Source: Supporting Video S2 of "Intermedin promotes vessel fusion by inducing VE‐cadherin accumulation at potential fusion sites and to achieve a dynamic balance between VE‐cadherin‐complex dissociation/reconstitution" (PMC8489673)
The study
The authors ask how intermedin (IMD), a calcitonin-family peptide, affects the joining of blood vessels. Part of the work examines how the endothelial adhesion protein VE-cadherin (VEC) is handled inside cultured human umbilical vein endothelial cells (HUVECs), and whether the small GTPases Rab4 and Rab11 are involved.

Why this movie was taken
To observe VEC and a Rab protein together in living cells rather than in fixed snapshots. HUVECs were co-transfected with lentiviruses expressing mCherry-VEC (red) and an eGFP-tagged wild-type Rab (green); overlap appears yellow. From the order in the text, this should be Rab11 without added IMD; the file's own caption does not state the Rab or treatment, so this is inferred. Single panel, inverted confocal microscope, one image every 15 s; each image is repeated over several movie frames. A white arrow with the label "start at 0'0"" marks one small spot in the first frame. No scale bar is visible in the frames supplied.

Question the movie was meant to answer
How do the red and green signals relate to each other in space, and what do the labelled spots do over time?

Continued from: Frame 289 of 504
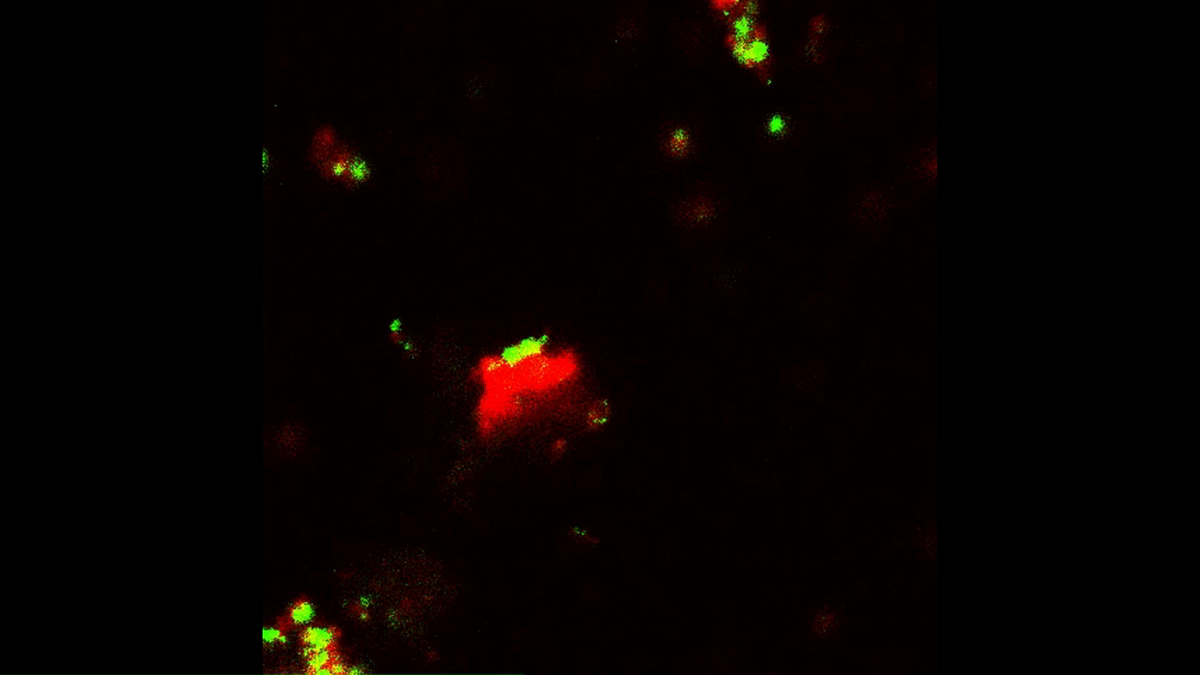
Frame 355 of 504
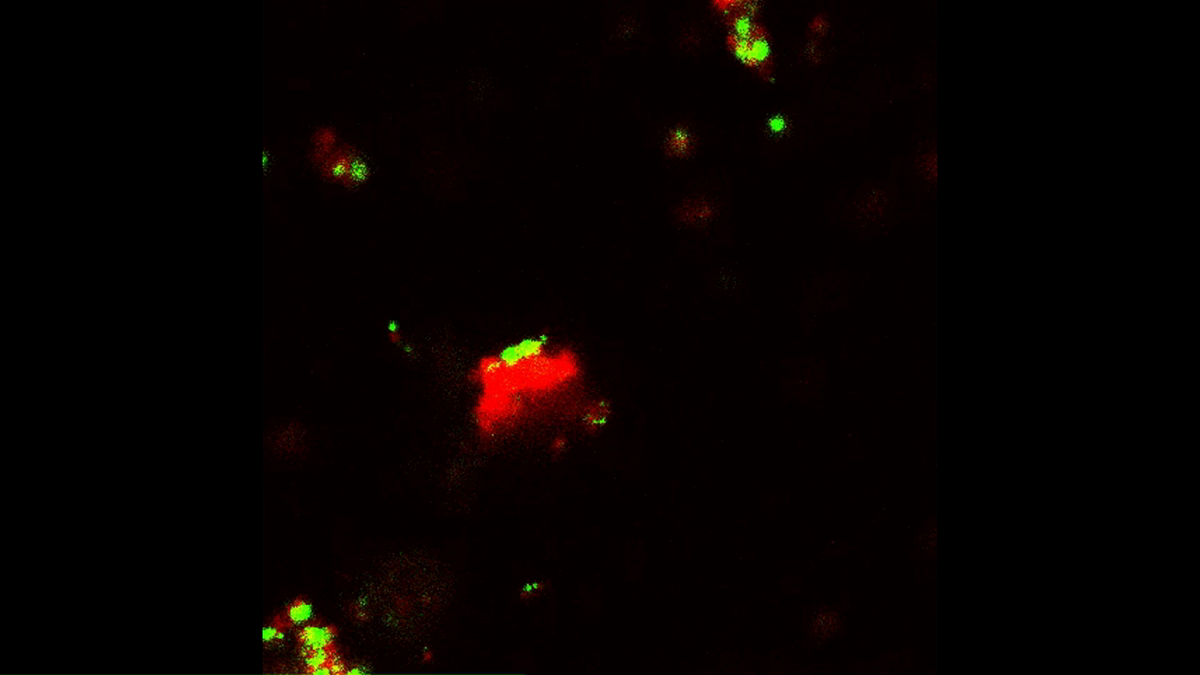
The marked carrier keeps travelling away from the large VEC store while passing in and out of the focal plane, and VEC and Rab are still together when it sharpens again. Over 2 min 30 s it almost vanishes from its faint streak, returns bright, moves about one and a half widths farther out with VEC on the side facing the store and Rab beyond, then backs up by almost a width. It then fades for four time points, about a minute, leaving only a weak haze along its route, and reappears about three widths from its position at the start of this interval. This recovery argues that the earlier dimming was defocus rather than fusion or cargo loss, although so long a gap makes its identity likely, not certain. Outward progress with a reversal could be opposing motors on microtubules or random wandering.

During the gap a faint VEC spot without visible Rab jitters a few widths to one side, probably another small VEC compartment. Far from the carrier, a tiny Rab punctum with no clear VEC shows in several time points at shifting positions and is absent between them, probably a separate mobile vesicle.

In the lower cluster, the small VEC–Rab puncta beside the main clumps lose about half their remaining Rab, more than static puncta elsewhere, so they are dispersing or leaving focus. The store and its Rab edge stay fixed. The destination remains unknown; no surface delivery is visible.

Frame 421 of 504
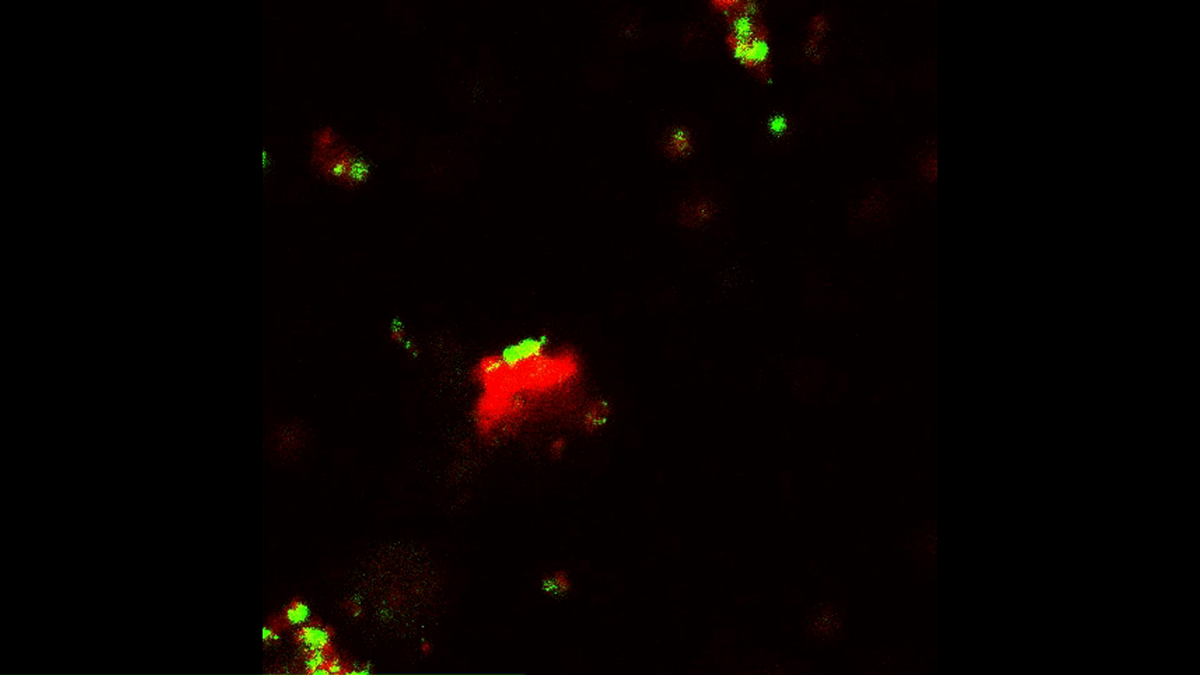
The marked carrier stops making outward progress and wanders in a small area, still carrying VEC and Rab together. It steps about one width toward the large VEC store, slips back over the next time points, fades, then reappears nearer the store. It finally swings away by nearly one and a half widths. Over 2 min 30 s it ends about one width to the side, at much the same distance from the store, so the earlier outward travel was not a sustained run. Opposing motors, loose tethering or plain diffusion could all produce this.

The carrier dims and recovers repeatedly. Once Rab almost disappears while VEC remains as a haze, and later both dim together; Rab returns each time, again favouring defocus over fusion or cargo loss. Rab faces the store in several time points, then lies beside VEC, consistent with a tumbling carrier or shifting domain.

A faint VEC spot without visible Rab comes and goes on the far side of the carrier from the lower cluster, so VEC still occupies small compartments that lack detectable Rab.

The store and its Rab edge stay fixed, while the lower cluster goes on losing both proteins from this plane; static puncta elsewhere barely fade, so bleaching does not explain it. No surface delivery is visible.

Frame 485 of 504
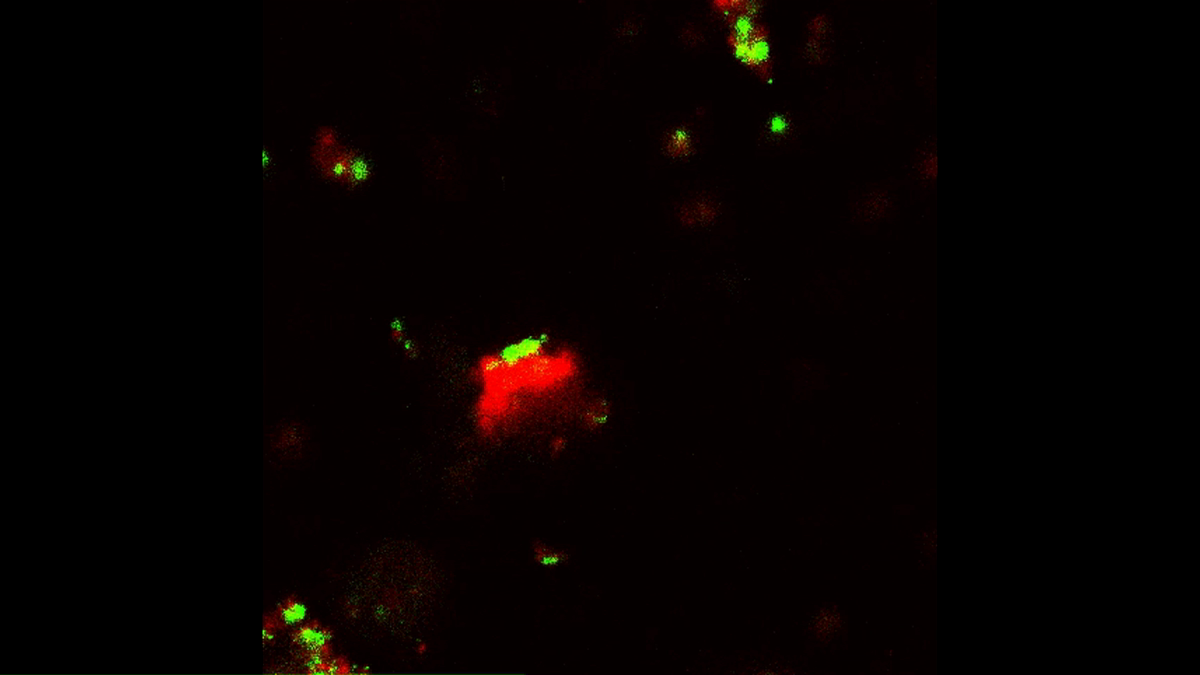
The marked carrier wanders again and then turns back toward the large VEC store, with VEC and Rab still together. At the first time point Rab nearly fades and VEC blurs, and both recover, as in the earlier focal excursions. The carrier then slips away from the store, comes back and edges sideways, before three successive inward steps of unequal size take it about one width nearer the store than it was 2 min 30 s ago, but still well separated. Consecutive steps in one direction could be a short motor-driven run or track switch, although random wandering can also produce them.

Rab briefly forms two patches, with VEC alongside, then a single compact one; no daughter vesicle separates, so domain remodelling or a turning carrier is likelier than fission. VEC lies nearer the store during the final approach.

The pairing has now lasted 18 min, apart from the focal gaps, strongly suggesting shared transport but not its destination. The store and its Rab edge stay fixed. The lower cluster is not stable: its main clump shrinks and breaks into smaller Rab-bearing pieces with VEC around them, losing about a fifth of its VEC and nearly a third of its Rab while static puncta elsewhere hold theirs. It may be dispersing or moving out of the plane. No fusion or surface delivery is visible.

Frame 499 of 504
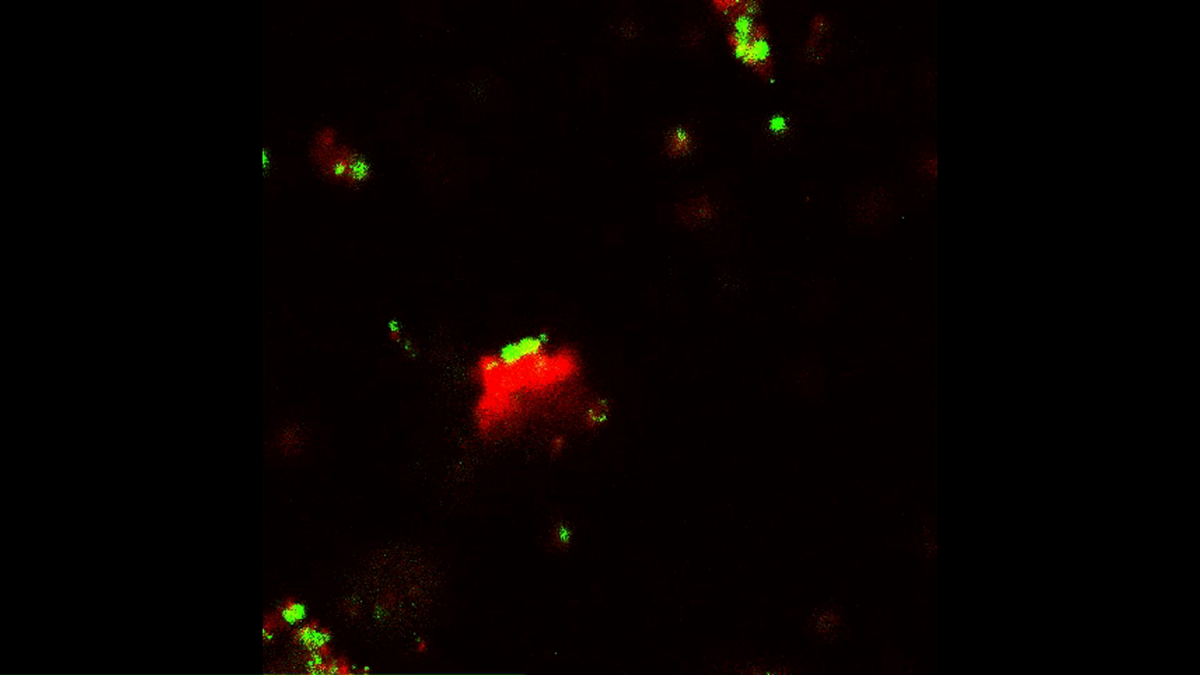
The marked carrier continues its inward turn, bringing VEC and Rab together toward the large VEC store by nearly one of its own widths in the first step, then only slightly farther in the next. With the inward steps just before, this makes five in a row, about two widths in 75 s. That could be a brief motor-driven run, but over the whole movie the carrier's successive steps keep almost no memory of direction and its mean squared displacement grows roughly in proportion to time, without a plateau over at least 5 min. Sampled every 15 s, its path therefore looks like unconfined random wandering; frequent motor reversals between images would look the same. Rab, which trailed VEC, now lies along its flank and then forms a compact patch, again suggesting tumbling or domain remodelling. VEC becomes a faint halo, at least partly because mCherry has faded across the field; unloading is not shown.

Beside the store, a small compartment shows Rab in a broken ring around weak VEC, as expected of Rab on a vesicle's limiting membrane.

The store and its Rab edge stay fixed. As the movie closes, sustained co-movement strongly supports shared transport, but the carrier remains separate from the store and completed recycling remains unseen.

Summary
Endothelial cells internalise VE-cadherin (VEC) from junctions and, as known from other work, sort it toward degradation or back to the surface, with Rab GTPases marking the routes. Here, over 18.5 min (75 distinct images at 15 s), one small carrier held VEC together with the tagged Rab, probably Rab11 without added IMD. It rearranged within 15 s, came closest to the large VEC store at about 8.5 min, then reversed and lay about five of its own widths away by 13 min. It then wandered and turned inward again, ending under two widths from its start.

Rab changed its position around VEC, as expected of a tumbling endosome, a shifting domain or two tethered vesicles. The arrangement usually carried over from one image to the next and bore no relation to the direction of travel, so motion between channel exposures is unlikely to create it. Repeated fading and recovery suggest excursions in depth. At this sampling the path resembles unconfined random wandering: directions are almost uncorrelated between steps and spread grows steadily with time. Opposing motors with frequent reversals could look the same; in other cells, early endosomes also move mainly short distances with occasional longer excursions (PMC3167862). The store and its Rab edge stayed fixed. No fusion, cargo release or surface delivery was visible.

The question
The movie answers partly. VEC and Rab share some compartments but are not uniformly colocalised: at frame 1 the store carries Rab along one edge, clusters mix both, and some puncta show mainly one. The marked carrier keeps both, usually side by side with some overlap, through reversals and jumps (frames 1, 21, 185, 355, 499), strongly supporting shared transport. Fading gaps, the longest about 1 min just before frame 355, make its continuous identity likely rather than certain. Small VEC spots without detectable Rab also move, at least two at once near frame 114, so visible Rab is not a requirement for VEC movement. Most other compartments stay nearly still. In earlier HUVEC work, most VEC vesicles near cell contacts co-localised with Rab11 (PMC6035189), but one tracked carrier, without a surface marker or comparison condition, cannot show that VEC recycles, that Rab drives the movement, or what IMD changes.

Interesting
1. A compartment beside the store shows diffuse VEC with weak Rab at frame 1. Its Rab rises about fourfold within roughly the first 3 min, then levels off as patches along its edge that form a broken ring at frame 499, while its VEC changes little and the Rab-only punctum slightly fades. It may be recruiting Rab to its limiting membrane during maturation; a small drift in focus could look similar. Low confidence. Test: fast z-stacks with an early-endosome marker.

2. The large store keeps Rab on one edge throughout. This could be a stable export domain, adjoining endosomes, or overexpressed VEC that Rab cannot enter. The persistence is clear; the meaning is uncertain. Test: bleach each signal separately, add Golgi and lysosome markers, and tag VEC at endogenous level.

3. The lower cluster reorganises while the rest of the field holds still. Its small VEC–Rab puncta, sharp at frames 1 and 185, fade to haze by 355, and its main clump then shrinks and fragments, with overall VEC down by about half and Rab by about two fifths. Fading elsewhere accounts for much of the VEC loss but not for the disappearance of the small puncta or the late Rab loss. They may disperse, fuse, or leave the plane. That it changes is clear; the cause is not. Test: volumetric tracking with and without nocodazole.

